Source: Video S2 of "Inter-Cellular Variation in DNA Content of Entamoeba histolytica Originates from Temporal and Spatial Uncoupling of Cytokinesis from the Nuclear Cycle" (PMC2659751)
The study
The authors examine how this single-celled human gut parasite copies its DNA, segregates its chromosomes and divides, using DNA content measurements, staining of microtubules and actin, cell sorting and live imaging.

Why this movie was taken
It is one of three real-time recordings of cell division. E. histolytica HM-1:IMSS trophozoites, grown without other organisms, were allowed to adhere to a plastic dish and given fresh growth medium to increase the number of divisions. They were kept at 37°C under 5% CO2. Single panel, 20× phase contrast; no fluorescent marker, so grey levels show cell outlines and contents, not a specific molecule. Recording began after constriction had started; the paper calls the thin connection between the two parts of a dividing cell a cytoplasmic bridge. The printed clock runs from 0 to about 40 s over 21 frames, about 2 s apart (the methods state 1 s capture intervals). Scale bar 20 µm.

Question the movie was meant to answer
What happens to a dividing cell, and to the cells around it, over this period?

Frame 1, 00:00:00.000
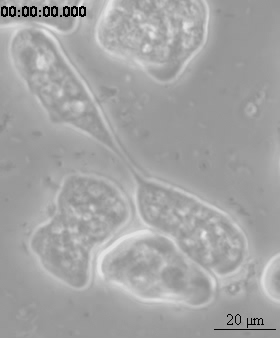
These are trophozoites of *Entamoeba histolytica*, motile amoebae with granular, vacuole-filled endoplasm inside a clearer, actin-rich cortex. They crawl by pushing out hyaline pseudopods, like the smooth, granule-poor lobe on the large cell above the dividing pair. From other work, mitosis occurs inside an intact nuclear envelope, and cytokinesis is only loosely tied to it. Actomyosin narrows the waist, but the final cut often depends on the halves crawling apart, and in *Entamoeba* a neighbouring amoeba sometimes moves in to help break the bridge. If division fails or is uneven, cells can end up with extra nuclei or DNA. The movie therefore asks whether this bridge is cut, how, and whether neighbours take part.

The dividing cell is now late in cytokinesis. Its two halves, both filled with granular endoplasm, are joined by a taut cytoplasmic bridge roughly 10 µm long and a few µm wide at most. The upper half tapers steeply into it, as expected if the adherent halves pull in opposite directions, though one frame cannot show the force. A two-lobed amoeba lies beside the bridge's lower end and another is pressed against the lower half; whether either is involved is still open. Nuclei cannot be made out, so their distribution is unknown.

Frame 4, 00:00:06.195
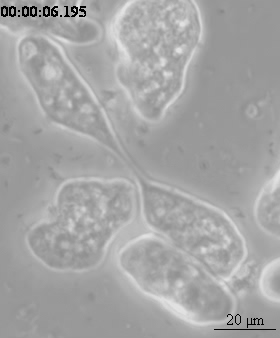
The bridge is still intact and no narrower, so these six seconds bring no progress toward abscission. The halves are not pulling apart either: the upper half's far end has drawn in by about 2 µm while the lower half has barely shifted. That weakens my suggestion of opposed traction, at least for now, though granules still churn in both halves.

The neighbours are more active. The large amoeba above the pair surges about 13 µm toward the bridge region within 4 s, at roughly 3 µm/s. Its clear lobe lengthens first, then granular endoplasm fills it; by 6 s the front broadens and has already slipped back by a micrometre or so. This fits pressure-driven, bleb-like motility, in which cortical actomyosin contraction pushes cytoplasm forward in bursts. The two-lobed amoeba spreads its upper lobe to the bridge's lower end, leaving only a narrow gap. The amoeba against the lower half slides along it, away from the bridge. These approaches could be early assistance or ordinary wandering in a crowded dish; neither cell visibly deforms the bridge.

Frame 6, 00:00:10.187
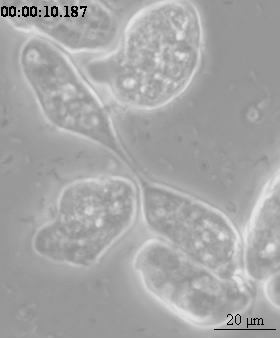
The bridge stays intact at about the same width, with the halves barely moving apart, while the neighbours reorganise around it. The large amoeba above the pair keeps withdrawing from the bridge: its front rounds up and draws back about 4 µm, most of it by 8 s. A clear bulge appears on its flank, followed by a granule-free lobe about 7 µm long that nearly reaches the upper half's side. Probably the cortex weakened or detached there, so internal pressure found a new outlet. This turn toward the daughter's flank weakens the idea that it was heading for the bridge itself.

The two-lobed amoeba pulls in its rear lobe by 2–3 µm but keeps its other lobe beside the bridge's lower end, as if polarising that way. The amoeba beneath the lower half slides about 5 µm farther from the bridge. Others spread along the upper half and up to the lower half's far end. The daughters are being crowded, but no neighbour visibly pulls on or crosses the bridge, so assistance remains unproven.

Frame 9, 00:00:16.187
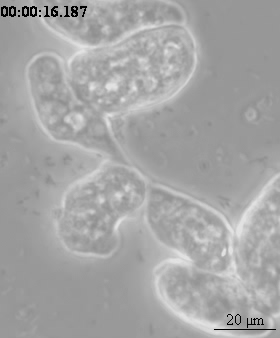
The two-lobed amoeba now reaches the bridge, making it the strongest candidate for a helper. It advances its upper lobe about 4 µm, closing the gap by about 14 s, and granular endoplasm fills the lobe along the bridge's lower end. Meanwhile it retracts its old rear by roughly 7 µm and bends into a C with a second lobe, so its polarity is not simply fixed on the bridge. The bridge still looks continuous, but the merged phase halos hide its true width. Contact could load it mechanically; no cutting is visible.

The large amoeba broadens its clear lobe by 12 s, fills it with endoplasm by 14 s, and then presses into the upper half's flank. That half bends and its far end draws in about 5 µm, while the lower half also shortens against its spreading neighbour. The daughters are therefore not stretching the bridge by crawling apart; compression by neighbours probably contributes to their shortening, alongside their own contraction.

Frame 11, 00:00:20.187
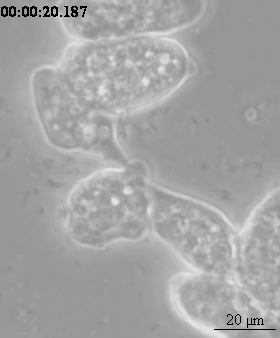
The two-lobed amoeba now pushes across the bridge, the first direct sign that a neighbour may be intervening. By 18 s it extends a clear second lobe against the lower half's side, and by 20 s granular endoplasm has entered it, closing the C as the cell becomes compact. At 20 s a new clear bulge, about 5 µm wide, emerges from its upper lobe and spans the bridge next to the lower half. Such rapid, granule-free swelling fits a pressure-driven bleb; squeezing under the bridge or climbing over it are both possible. The bridge outline is lost where they overlap, so severing is neither shown nor excluded.

The upper half keeps shortening: its far end draws in another 4–5 µm as the large amoeba overlaps its flank, while its bridge-side taper stays in place. The lower half barely moves, and the cell beneath it slides away. Neither daughter is pulling free, so any imminent cut would probably owe more to the neighbour's push than to traction by the daughters.

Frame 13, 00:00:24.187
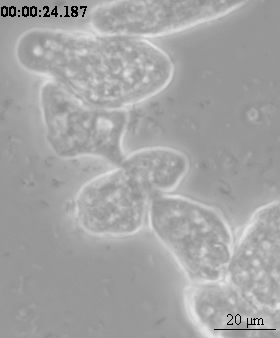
The two-lobed amoeba is now passing through the bridge site, turning its bleb into a leading pseudopod. The clear bulge grows about 8 µm by 22 s and another 5 µm by 24 s, as granular endoplasm fills it and the cell body behind shrinks inward by 3–4 µm. Contraction at the rear is probably driving cytoplasm forward. The cell is pinched into a waist where the bridge should run, consistent with the bridge persisting as a strap it squeezes under or over, although the edge of the opening between the daughters could also shape it. The daughters' facing tips separate by roughly 2–3 µm, suggesting that the wedge is stretching the bridge; overlap still hides whether it is intact.

The large amoeba turns away from the bridge, blebbing past the upper daughter's far end and streaming into a lobe about 14 µm long while its opposite end retracts. That makes deliberate help from it less likely. Both daughters become more compact rather than crawling apart.

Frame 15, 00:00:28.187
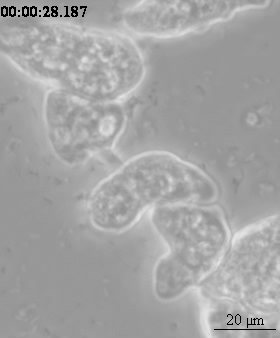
The intruding amoeba has probably broken the bridge, or stretched it close to failure, though its body still hides the decisive segment. At 26 s it remains pinched while its leading lobe bends along the lower daughter. By 28 s the waist has opened into a smooth crescent, as expected if a restraining strap gave way, although simply moving through the opening could also release it. The upper daughter's broad taper drains into its body, leaving a pale, granule-poor stub about 7 µm long and still some 5 µm wide that ends at the intruder's edge. Its pallor suggests a flattened, emptied sheet rather than a narrow thread. Beside the stub, a separate blunt corner of the daughter stays spread, probably held by adhesion. No matching strand is visible at the lower daughter, whose near end is displaced about 4 µm and flattened against the intruder.

The lower daughter also becomes motile: a clear bulge at its far end by 26 s grows into a lobe roughly 14 µm long, with granular endoplasm entering it. This outward movement may now add tension, so the daughter is no longer merely passive. The large amoeba continues away, drawing in its rear by about 9 µm.

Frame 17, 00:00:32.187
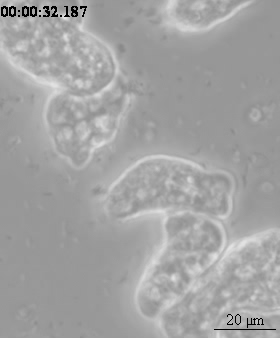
The bridge has now almost certainly parted, strengthening what the last note could only call probable. By 30 s the upper daughter has drawn the 7 µm stub into a ragged edge, and clear medium separates it from the intruder. By 32 s that edge has smoothed into a shoulder, across a gap of about 12 µm with no visible strand. A short cone now points outward 8–10 µm along the same side, but it grows from the corner that was already spread beside the stub, so it more likely marks a remaining adhesion than the broken bridge end. Loss of the stub within 2 s fits release of tension plus cortical contraction, and the daughter keeps its contents, so its membrane has probably resealed. A hairline thread, such as other dividing cells in this study draw out, could escape detection here. Because the intruder covered the breaking point, whether it cut or only stretched the bridge remains inferred.

The intruder keeps going, drawing in its tapered rear by 5–6 µm and pushing a new bulge from its front by 32 s. The lower daughter streams granular endoplasm into its lobe, widening the neck and advancing about 7 µm away from its sister, while a neighbour spreads alongside. The upper daughter stays nearly in place, so traction from that side probably contributed little.

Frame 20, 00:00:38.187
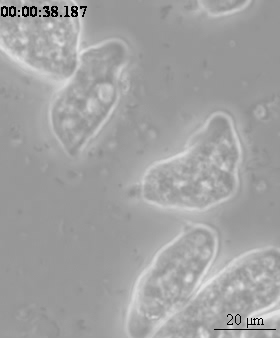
Both daughters now behave as separate, motile trophozoites, each with its bridge-facing side as the rear. From 34 s the upper daughter bulges around the withdrawing large amoeba, and by 38 s it has a lobe about 10 µm beyond its old far end, while the cone beside the old bridge site is pulled in by about 4 µm, as a trailing adhesion would be. The lower daughter loses its waist by 34 s, lengthens into a smooth rod and advances several micrometres the other way. A small ragged tuft at its near end could be a bridge remnant or a trailing uroid. The daughters' facing ends separate from roughly 35 to 44 µm with no strand visible between them. The upper daughter's movement follows the break, so it is better read as a consequence of separation than its cause.

The intruder loses contact with the lower daughter by 36 s and repolarises, replacing its old front with a lobe that points away from the lower daughter and fills with endoplasm as its rear draws in about 11 µm. It follows neither daughter, so any attraction to the bridge was probably brief, and chance collision remains possible.

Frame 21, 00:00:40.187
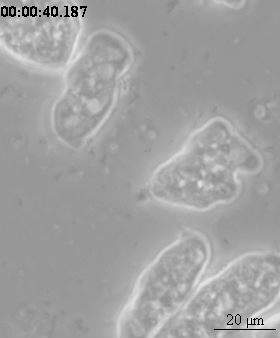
The separation holds through the end of the recording: both daughters keep crawling as independent cells, about 45 µm apart with no strand visible between them. The upper daughter widens its clear front and advances it about 3–4 µm. Granular endoplasm fills the lobe, and a large vacuole, probably the same one seen before, is carried some 7 µm forward. The cone at its rear blunts and follows by about 2 µm, as expected if rear contraction drives the flow. The lower daughter moves its bridge-side end 2–4 µm farther away, with its small tuft still attached.

The intruder changes direction again, stalling its latest lobe and pushing out a new one, about 7 µm long, from its side, while its rear draws in about 3 µm. Such repeated repolarisation fits exploratory wandering. The movie therefore supports neighbour-assisted separation, but cannot show whether the intruder was recruited or arrived by chance, nor how nuclei were shared.

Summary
*E. histolytica* trophozoites crawl by contracting a cortex around fluid cytoplasm: clear bulges swell out, granular endoplasm streams in and the rear retracts. The dividing cell begins late in cytokinesis, its halves joined by a thin bridge that shows no progress toward breaking through about 10 s. Both halves shorten rather than pull apart, while neighbours crowd them. The two-lobed amoeba closes its gap to the bridge by about 14 s, pushes a clear lobe across it at 20 s and fills that lobe with endoplasm by 24 s, pinched where the bridge should run. Its waist opens by 28 s, leaving a pale, emptied stub on the upper daughter. That stub retracts by 30 s, and by 32 s a gap of about 12 µm makes separation almost certain. The lower daughter starts extending at about 26 s, and the upper follows after the break. By 40 s both crawl independently, about 45 µm apart, while the intruder wanders off separately.

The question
The movie answers this partly. It clearly shows the halves separating into two motile cells: the bridge is intact at 0 and 10 s, a neighbour occupies its site at 24 s, and the daughters are apart at 32 and 40 s. The order of events, with little traction by the daughters beforehand, makes neighbour-assisted separation the best reading. In *Dictyostelium*, daughters' traction drops as a neighbour passes under the furrow, consistent with its cutting the connection (PMC6562445). Here the intruder covers the breaking point, so the break probably falls around 24–30 s, but whether it cut, stretched or merely coincided with a failing bridge is unseen. The study's other recordings add two limits: their bridges can thin to barely visible threads, and in the aborted division (Video S3) the larger daughter appears to return and fuse with its sister more than five minutes into the recording. Ten seconds apart is therefore not proof of permanent division. One event cannot distinguish recruitment from chance, and nuclear or DNA partition is invisible here.

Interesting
First, the upper daughter loses its 7 µm stub within about 2 s without obvious loss of contents. This could mean released tension plus rapid membrane resealing. I am confident of the retraction and moderately so of resealing. Laser cutting of isolated bridges, with a membrane-impermeant dye and actin and membrane reporters, would test both.

Second, the intruder carries a small ragged tuft throughout. It starts on its flank, in the cleft beside the old rear lobe, and trails at the rear once that lobe is pulled in, while the front lobes keep changing. It predates the crossing, so it is not a piece of the bridge. It may be attached debris or surface material gathered at a stable uroid; in this species, ligand-bound surface receptors are capped to the rear with help from myosin II (PMC3071361). My confidence is moderate; a myosin II reporter and surface-label capping would test this.

Third, the two-lobed amoeba crosses the bridge while the large one turns away. Bridges might release a local attractant: in *E. invadens*, fluid drawn from beside a furrow attracted 37% of tested cells. The same test failed in *Dictyostelium*, where neighbours seem to collide by chance and be carried to the furrow by cortical flow (both in PMC6562445). Crowding might also decide who crosses. My confidence in attraction is low. Repeating the micropipette test in *E. histolytica*, alongside surface beads and tracks around many dividing and non-dividing cells, would separate these.

